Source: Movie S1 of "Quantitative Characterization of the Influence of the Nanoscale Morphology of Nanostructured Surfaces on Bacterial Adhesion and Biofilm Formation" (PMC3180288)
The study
The authors coat glass coverslips with nanostructured titanium dioxide films of four thicknesses (50 to 300 nm), which differ in nanoscale roughness, and measure protein adsorption, bacterial adhesion and biofilm formation by Escherichia coli and Staphylococcus aureus on them.

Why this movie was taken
It shows living E. coli biofilm on the thinnest, least rough film (50 nm; rms roughness about 16 nm), incubated for 3 days and examined in situ by confocal microscopy. Single panel; viable E. coli are red (SYTO 17 Red nucleic acid stain), so red here does not mean dead cells. No other marker is described. The 25 frames carry a printed clock from 0 to about 279 s, about 11.6 s apart. The caption says both that imaging was in real time and that the movie shows sections from top to bottom through the sheet, so successive frames may differ in depth as well as time; this is unsure. No scale bar is printed and the strain is not given.

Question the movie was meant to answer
How are live E. coli arranged in a biofilm on this surface, and what, if anything, changes in cell position or grouping across the frames?

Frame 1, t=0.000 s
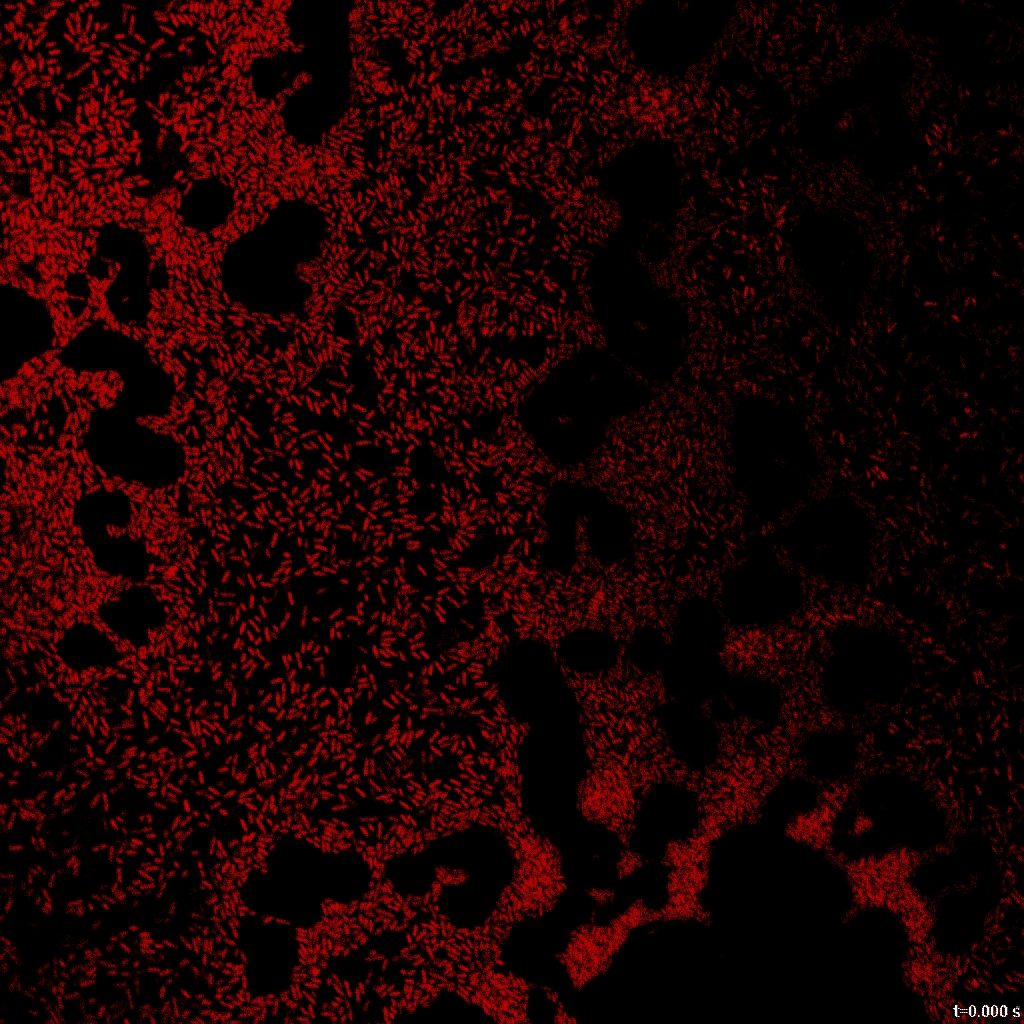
Escherichia coli has had three days to colonise a 50 nm nanostructured titania film, the smoothest in the study. In such biofilms, cells generally attach through surface adhesins such as fimbriae, divide in place, and become held together by curli, polysaccharides and other matrix, while fluid-filled gaps can help nutrients and waste exchange. SYTO 17 binds nucleic acid, so it shows the cell bodies, taken here as viable, but not the matrix, flagella or titania. The experiment asks how surface roughness shapes this community; this movie covers one surface, and its frames may step through depth as well as time.

The population is already an extensive, uneven sheet. Short, separate rods, many seen lengthwise and so lying roughly in the optical plane, are loosely spaced with mixed orientations across much of the field, with small side-by-side groups. Elsewhere they crowd into dense bands bordering rounded, sharply bounded cell-free spaces. These spaces could be fluid channels, unstained matrix, trapped bubbles or areas never colonised; one section cannot tell. Few if any long filaments appear, so division has probably kept pace with growth. The weaker signal on one side may mean the sheet is tilted out of focus, rather than less viable. Motion cannot yet be judged.

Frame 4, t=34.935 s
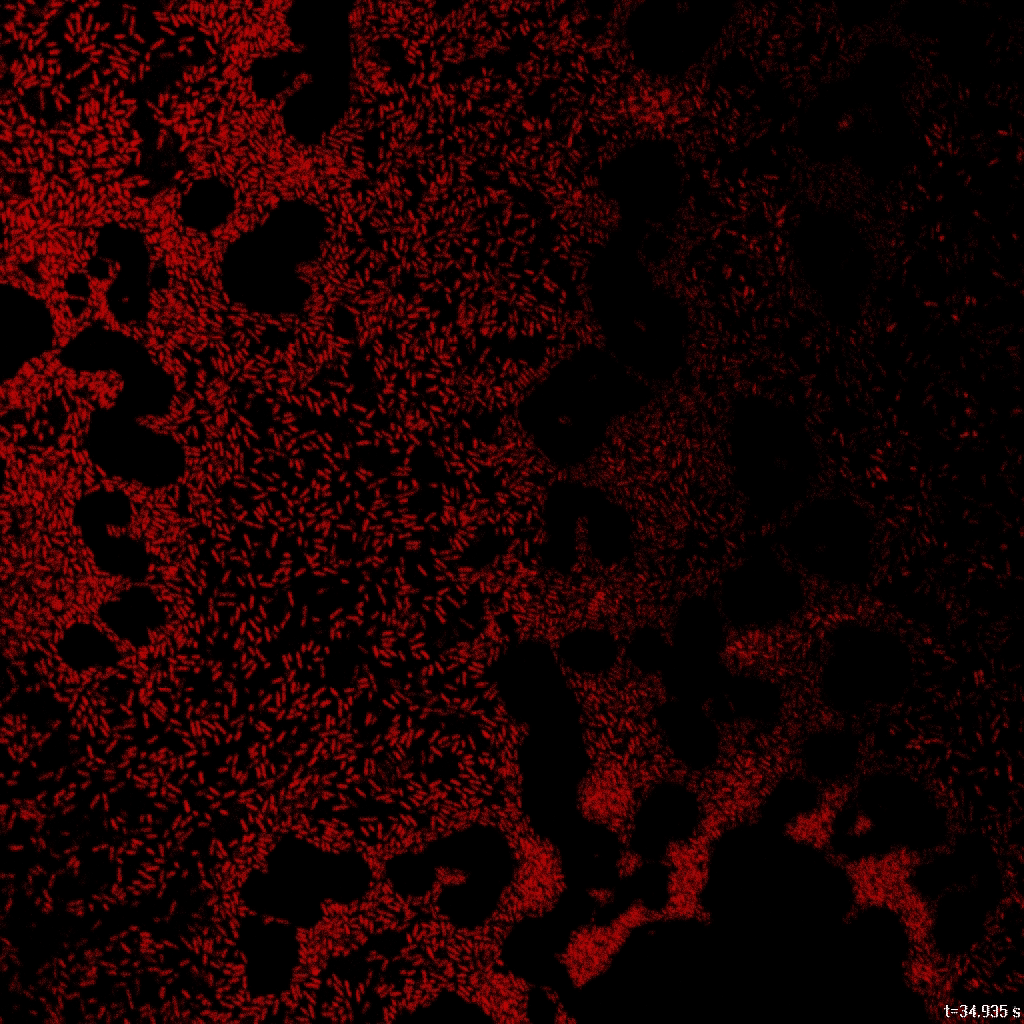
The biofilm cells are being held in place. Over 35 s, nearly all rods I can follow, in sparse and crowded areas alike, keep position and angle, and the side-by-side groups stay together. A freely suspended E. coli would diffuse several micrometres in this time, and a swimmer would go much farther, so even cells with dark space around them are probably anchored to the titania or embedded in unstained matrix. The hold is not perfect for every cell: one isolated cell in the sparse area, a round spot at first, becomes an elongated rod in place by 35 s, probably tipping from upright toward flat while one end stays attached. No clear division or dispersal is visible, and growth would hardly register within half a minute.

The crowded borders and cell-free spaces keep their outlines. SYTO 17 signal already shifts in opposite directions, falling by roughly a tenth around the central voids and on the weak side and rising by almost as much in the sparse area beyond the left-hand voids. That pattern fits a slow tilt or depth change of the section better than altered viability. Since the same rods persist, there has been no large step through the sheet so far.

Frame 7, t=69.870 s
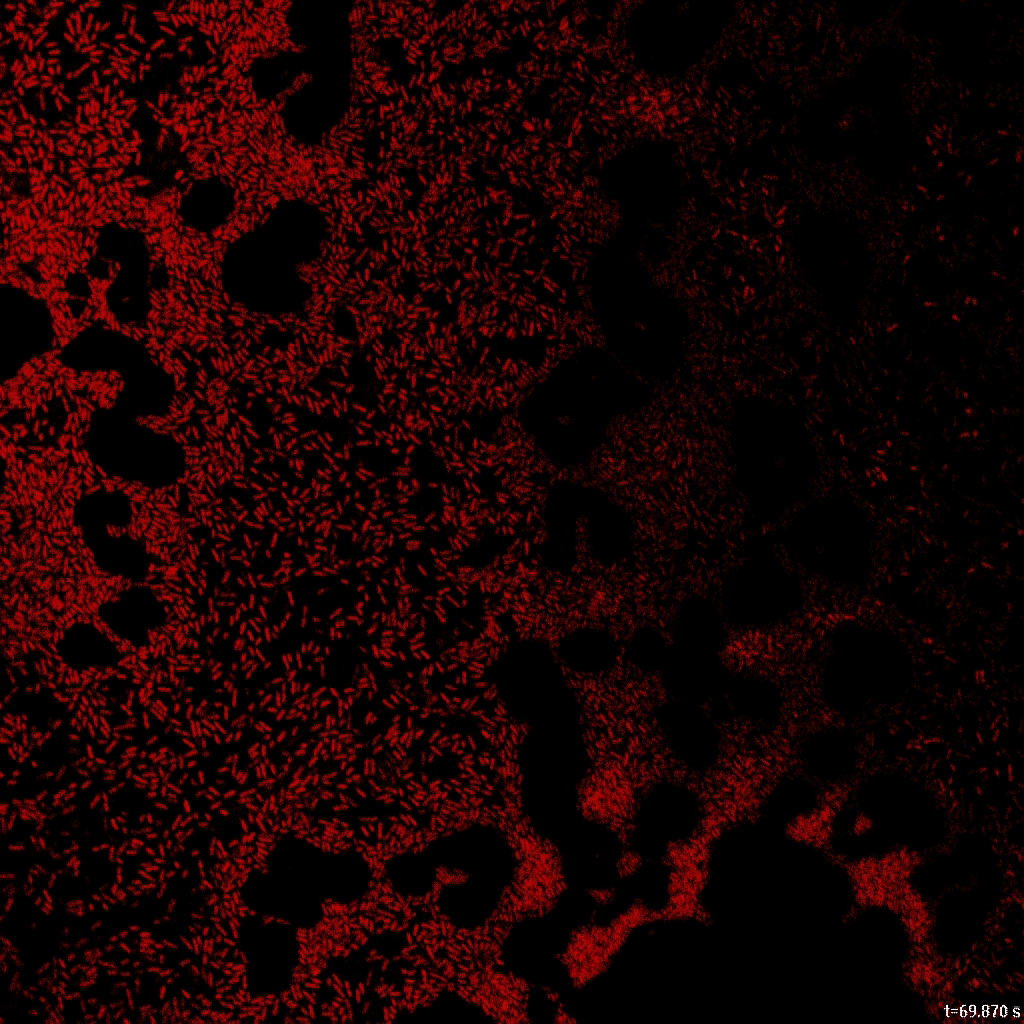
The community stays locked in place for a second half-minute: separate rods and side-by-side groups in the sparse areas keep their positions and angles, and I see no traceable cell swim off, divide or cross a void. Holding this long strengthens the case for attachment by adhesins or matrix.

What changes is how much SYTO 17 signal the cells give, and it changes both ways. Around the central voids the signal has fallen to about 80% of its starting value, and on the weak side to about 73%, with the rods still in place. In the sparse area beyond the left-hand voids, farthest from the weak side, it has risen by about a fifth, and rods that were faint become sharper where they lie. The packed cells between these extremes hold nearly steady. Death, dye loss or uniform bleaching would not brighten one end of the sheet while dimming the other; a slow shift of the optical section through a tilted sheet fits better. The crowded clumps beside the large void fade less than the loosely spaced cells nearby, so cells there may be stacked deeper. The depth shift is still small, because the same rods remain recognisable.

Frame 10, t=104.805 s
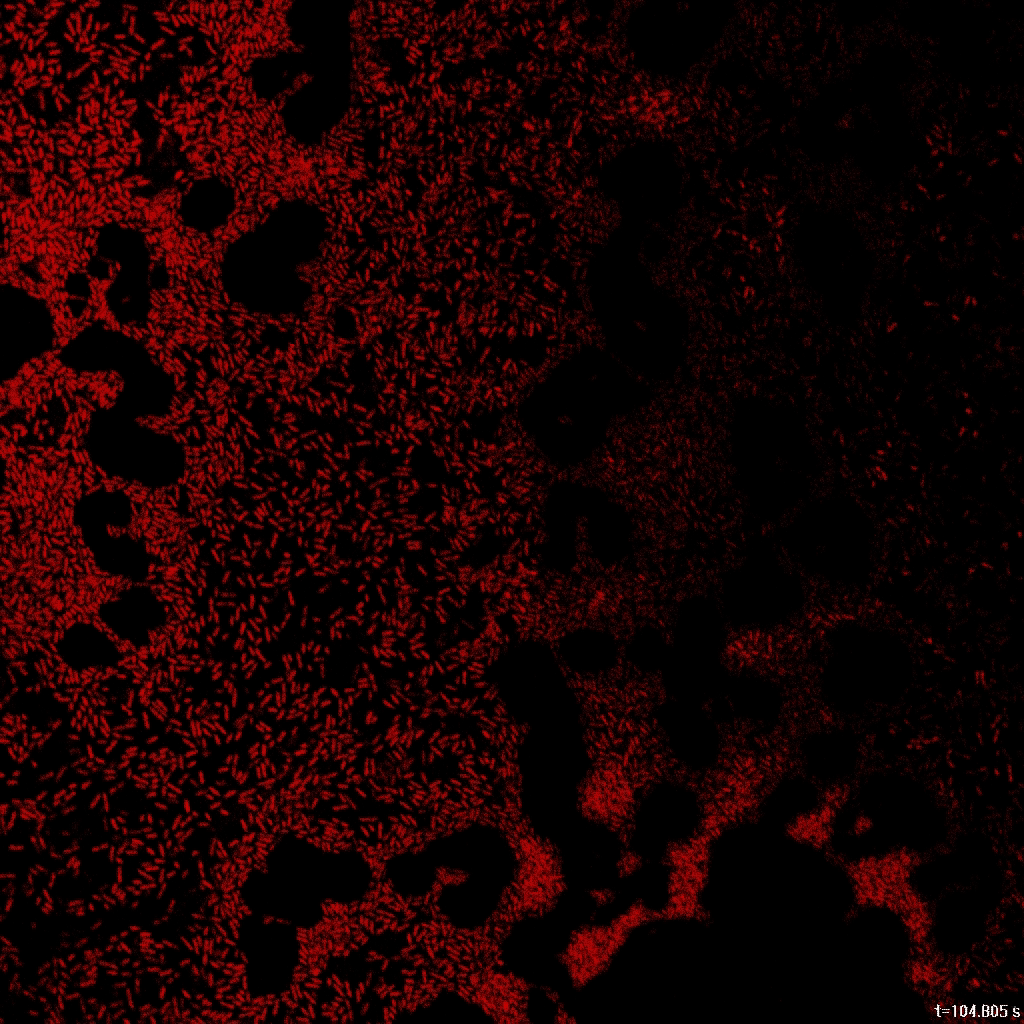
Almost all biofilm cells remain fixed to one another and to their surroundings through this third half-minute. Rods between the left-hand voids and in the sparse area beside them can be matched one by one at the same place and angle. Even the narrow bridges and finger-like projections bordering those voids keep their shape, so either their cells are attached to the titania or matrix is stiff enough to hold them against thermal motion and any flow. A clear exception lies on the weak side: between about 80 and 105 s, one isolated rod swings by roughly 45 degrees and then holds its new angle. It stays within a cell length, so it is probably attached near one end and briefly free to turn, rather than swimming.

The slow change in SYTO 17 signal continues both ways. Most rods around the central voids and on the weak side dim further, while the sparse area beyond the left-hand voids has now gained more than a quarter. Bleaching or dye loss alone would not brighten cells, so this favours a gradual depth shift through a tilted sheet. It need not mean any change in viability, and the stacking suggested earlier remains a guess.

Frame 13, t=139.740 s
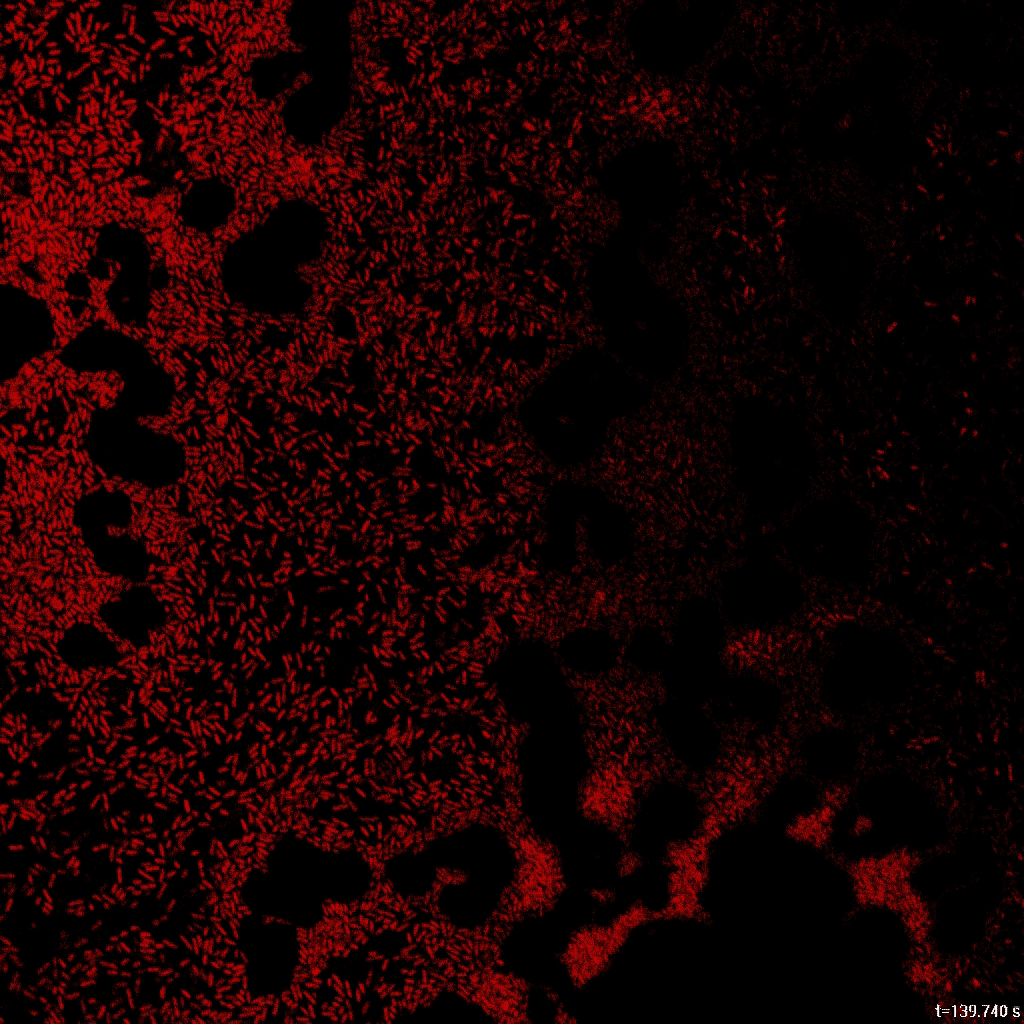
The biofilm keeps its architecture, now through 140 s: the same rods lie at the same angles around the left-hand voids, and the thin cell bridges between those voids neither break nor spread. This stillness says the cells are held, not that they are inactive. Even E. coli doubling every 20 minutes, as in rich medium, would lengthen by only about 8% in this time, and cells in a three-day biofilm probably grow more slowly. Attachment still leaves the odd cell some freedom: between about 116 and 140 s, an isolated rod in the sparse area turns by about 30 degrees and shows more of its length, as if a partly tilted cell were settling flat. That is too fast to be growth.

A small point of SYTO 17 signal inside one central void dims in place, while another nearby stays put. If these are cells, they are held there too, which makes a gas bubble less likely for those voids.

Around the central voids the signal drops by about another tenth, while the sparse area beyond the left-hand voids still gains a little. That opposite trend again points to the section moving through a tilted sheet. With the same rods still visible, any depth change is probably under a cell width or so, and this stretch reads mainly as time.

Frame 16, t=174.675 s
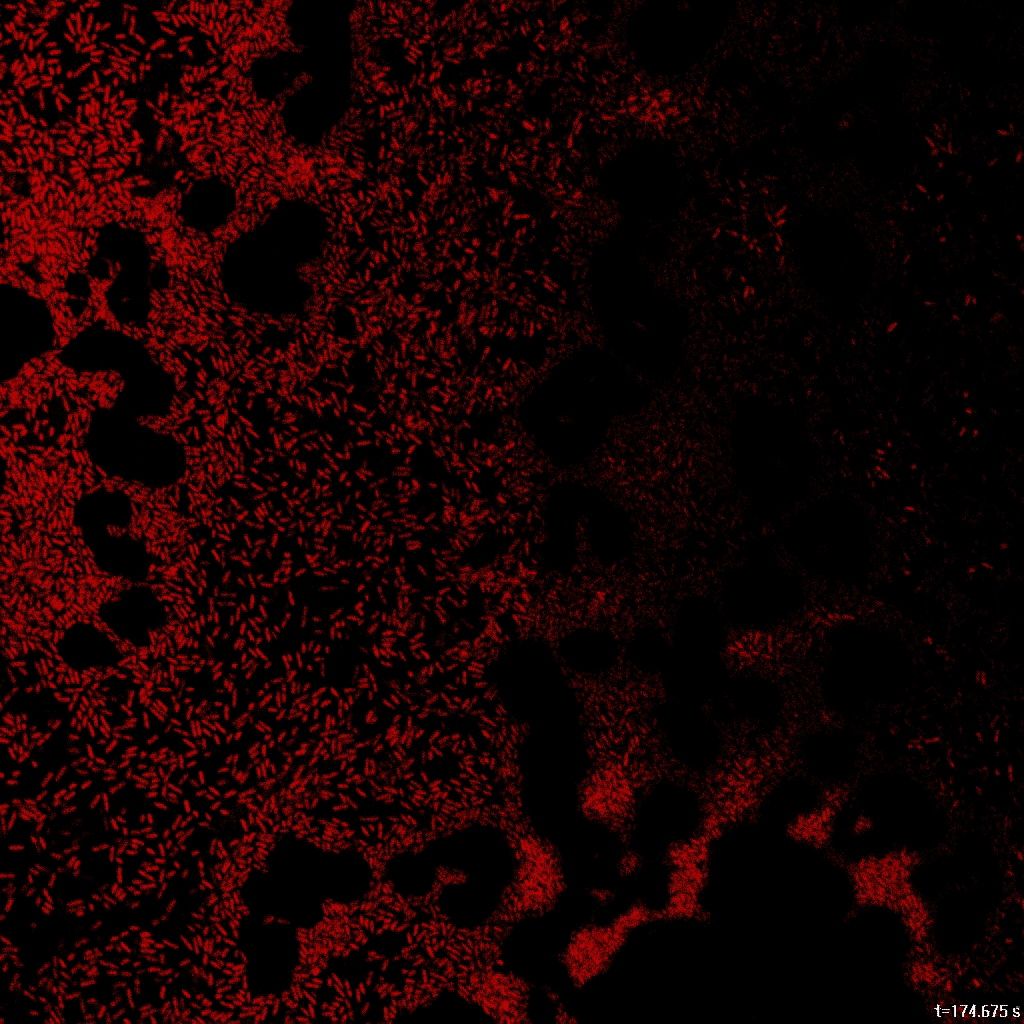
The biofilm as a whole still does not rearrange, now through about 175 s. Around the left-hand voids the same rods, side-by-side groups and thin bridges keep their places and angles. Loosely spaced rods are as still as packed ones for the most part, so crowding alone cannot be what holds them.

Two cells break the pattern. In the sparse area beyond the left-hand voids, a rod swings by about 40 degrees between 140 and 163 s: one end stays near its original place while the faint end sweeps round and comes into sharper view. It then stops, as a cell attached at one pole might do if its loose end caught the surface or matrix. At the outer margin of the weak side, a cell-sized body appears and changes shape and place from frame to frame within about a cell length or two. A freely diffusing cell would leave that spot between frames, so it is probably loosely tethered.

SYTO 17 signal slips further around the central voids and on the weak side. The packed cells around the left-hand voids change by only about 1%, and the sparse area beyond them still brightens. The loss is therefore not spreading evenly over the sheet, which leaves bleaching a small share at most. The dimming is no evidence of death or dispersal.

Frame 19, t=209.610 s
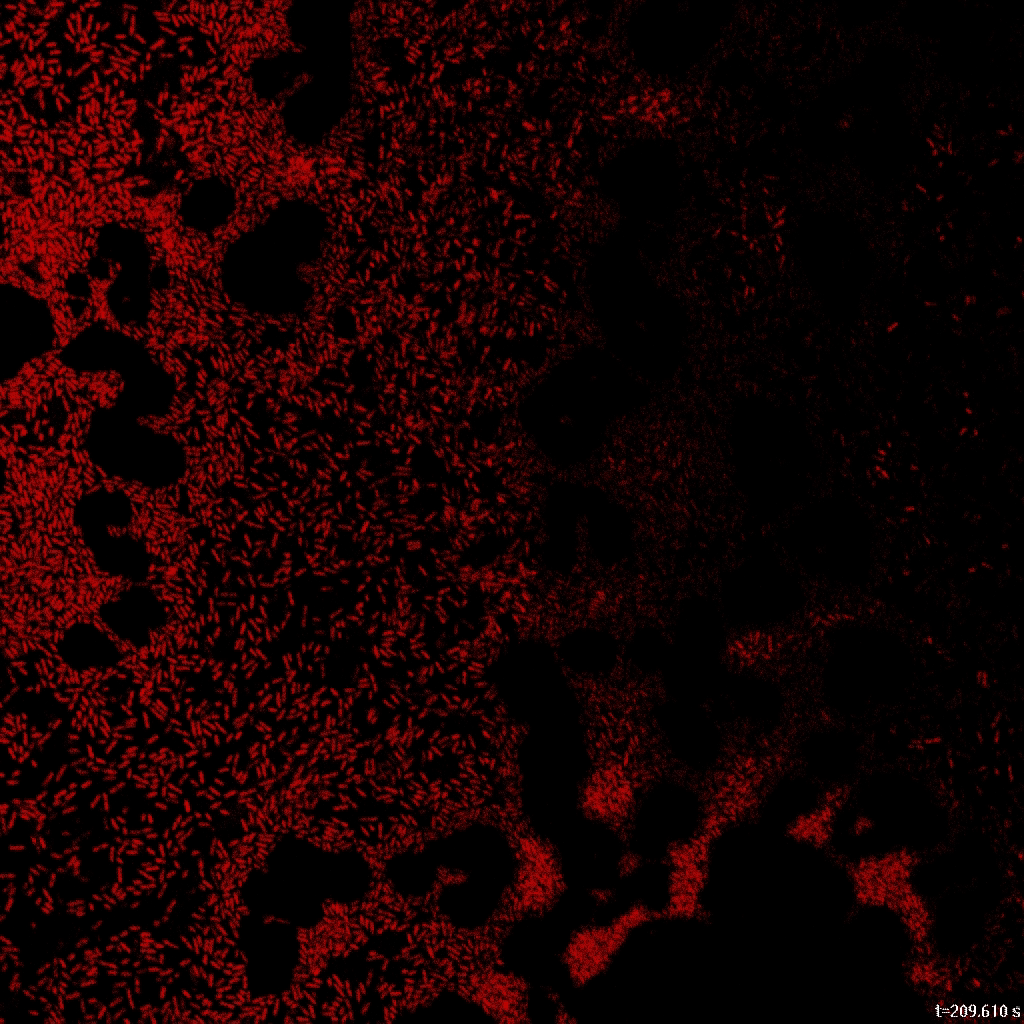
Nearly all the biofilm cells stay locked in place through about 210 s. Around the left-hand voids, rods keep their neighbours and angles, and the thin bridges between voids remain joined. Attachment or matrix probably holds packed and isolated cells alike, on a timescale where any remodelling by growth or matrix secretion would be too slow to see. The loose body at the outer margin of the weak side is the contrast: it keeps turning and shifting within about a cell length or two, at times lying as a clear rod, so some cells there are tethered rather than fixed. In the sparse area beyond the left-hand voids, another rod begins to swing by the end of this stretch while its neighbours stay still.

SYTO 17 signal falls most around the central voids and on the weak side, by about a tenth. The rods between left-hand and central voids lose only a few per cent, the crowded clumps beside the large lower void about 2%, and the sparse area beyond the left-hand voids still gains. Uniform bleaching explains this poorly. A slight focus shift would dim a single layer first, whereas stacked cells would still supply signal from neighbouring depths, so the clumps are probably thicker. The persisting rods again argue against a large depth step, and their dimming does not show lost viability.

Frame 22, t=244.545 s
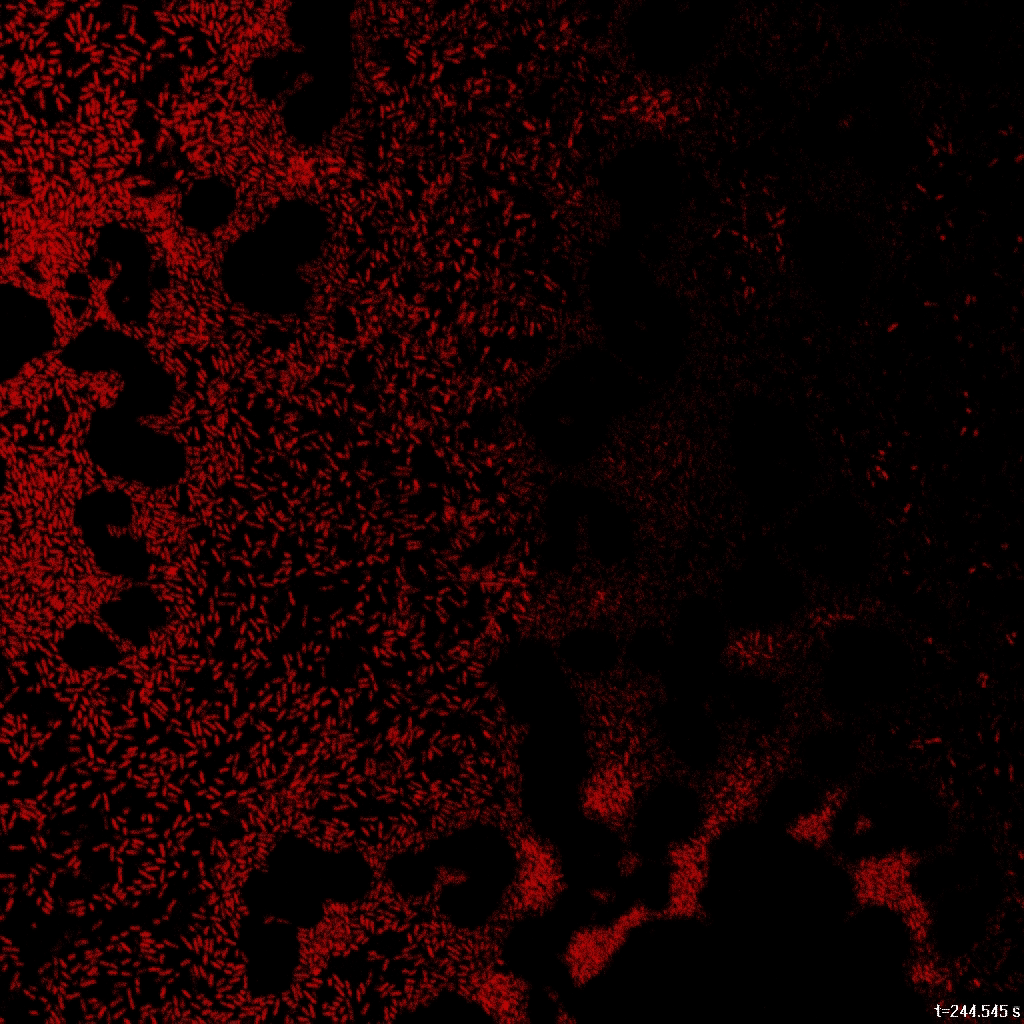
The biofilm stays fixed overall through about 245 s: rods around the left-hand voids keep their places, angles and neighbours, and the thin bridges stay joined. A few isolated cells do move. On the weak side a bright rod turns by about 55 degrees in place, and in the sparse area beyond the left-hand voids another swings further and then part of the way back. Turning without leaving suggests attachment near one point. The loose body at the outer weak margin has nearly faded out, and elsewhere along that margin two cell-sized bodies now lie where there were none at 210 s. They may have drifted in or moved into the section; a few cells there are evidently not bound firmly.

The lasting pattern does hint at how the sheet formed. Beside the left-hand voids, neighbouring rods lie nearly parallel in small patches, whereas the sparse cells point in many directions. In E. coli colonies growing under agarose, growth breaks the population into small domains of aligned cells [PMC6180060], so these patches probably record earlier growth, though capillary forces or settling could also align cells.

SYTO 17 signal slips again around the central voids, which fits a small focus shift, with bleaching a minor part at most. The clumps beside the large lower void remain bright but show few full-length rods, so their cells may be tilted or upright as well as stacked.

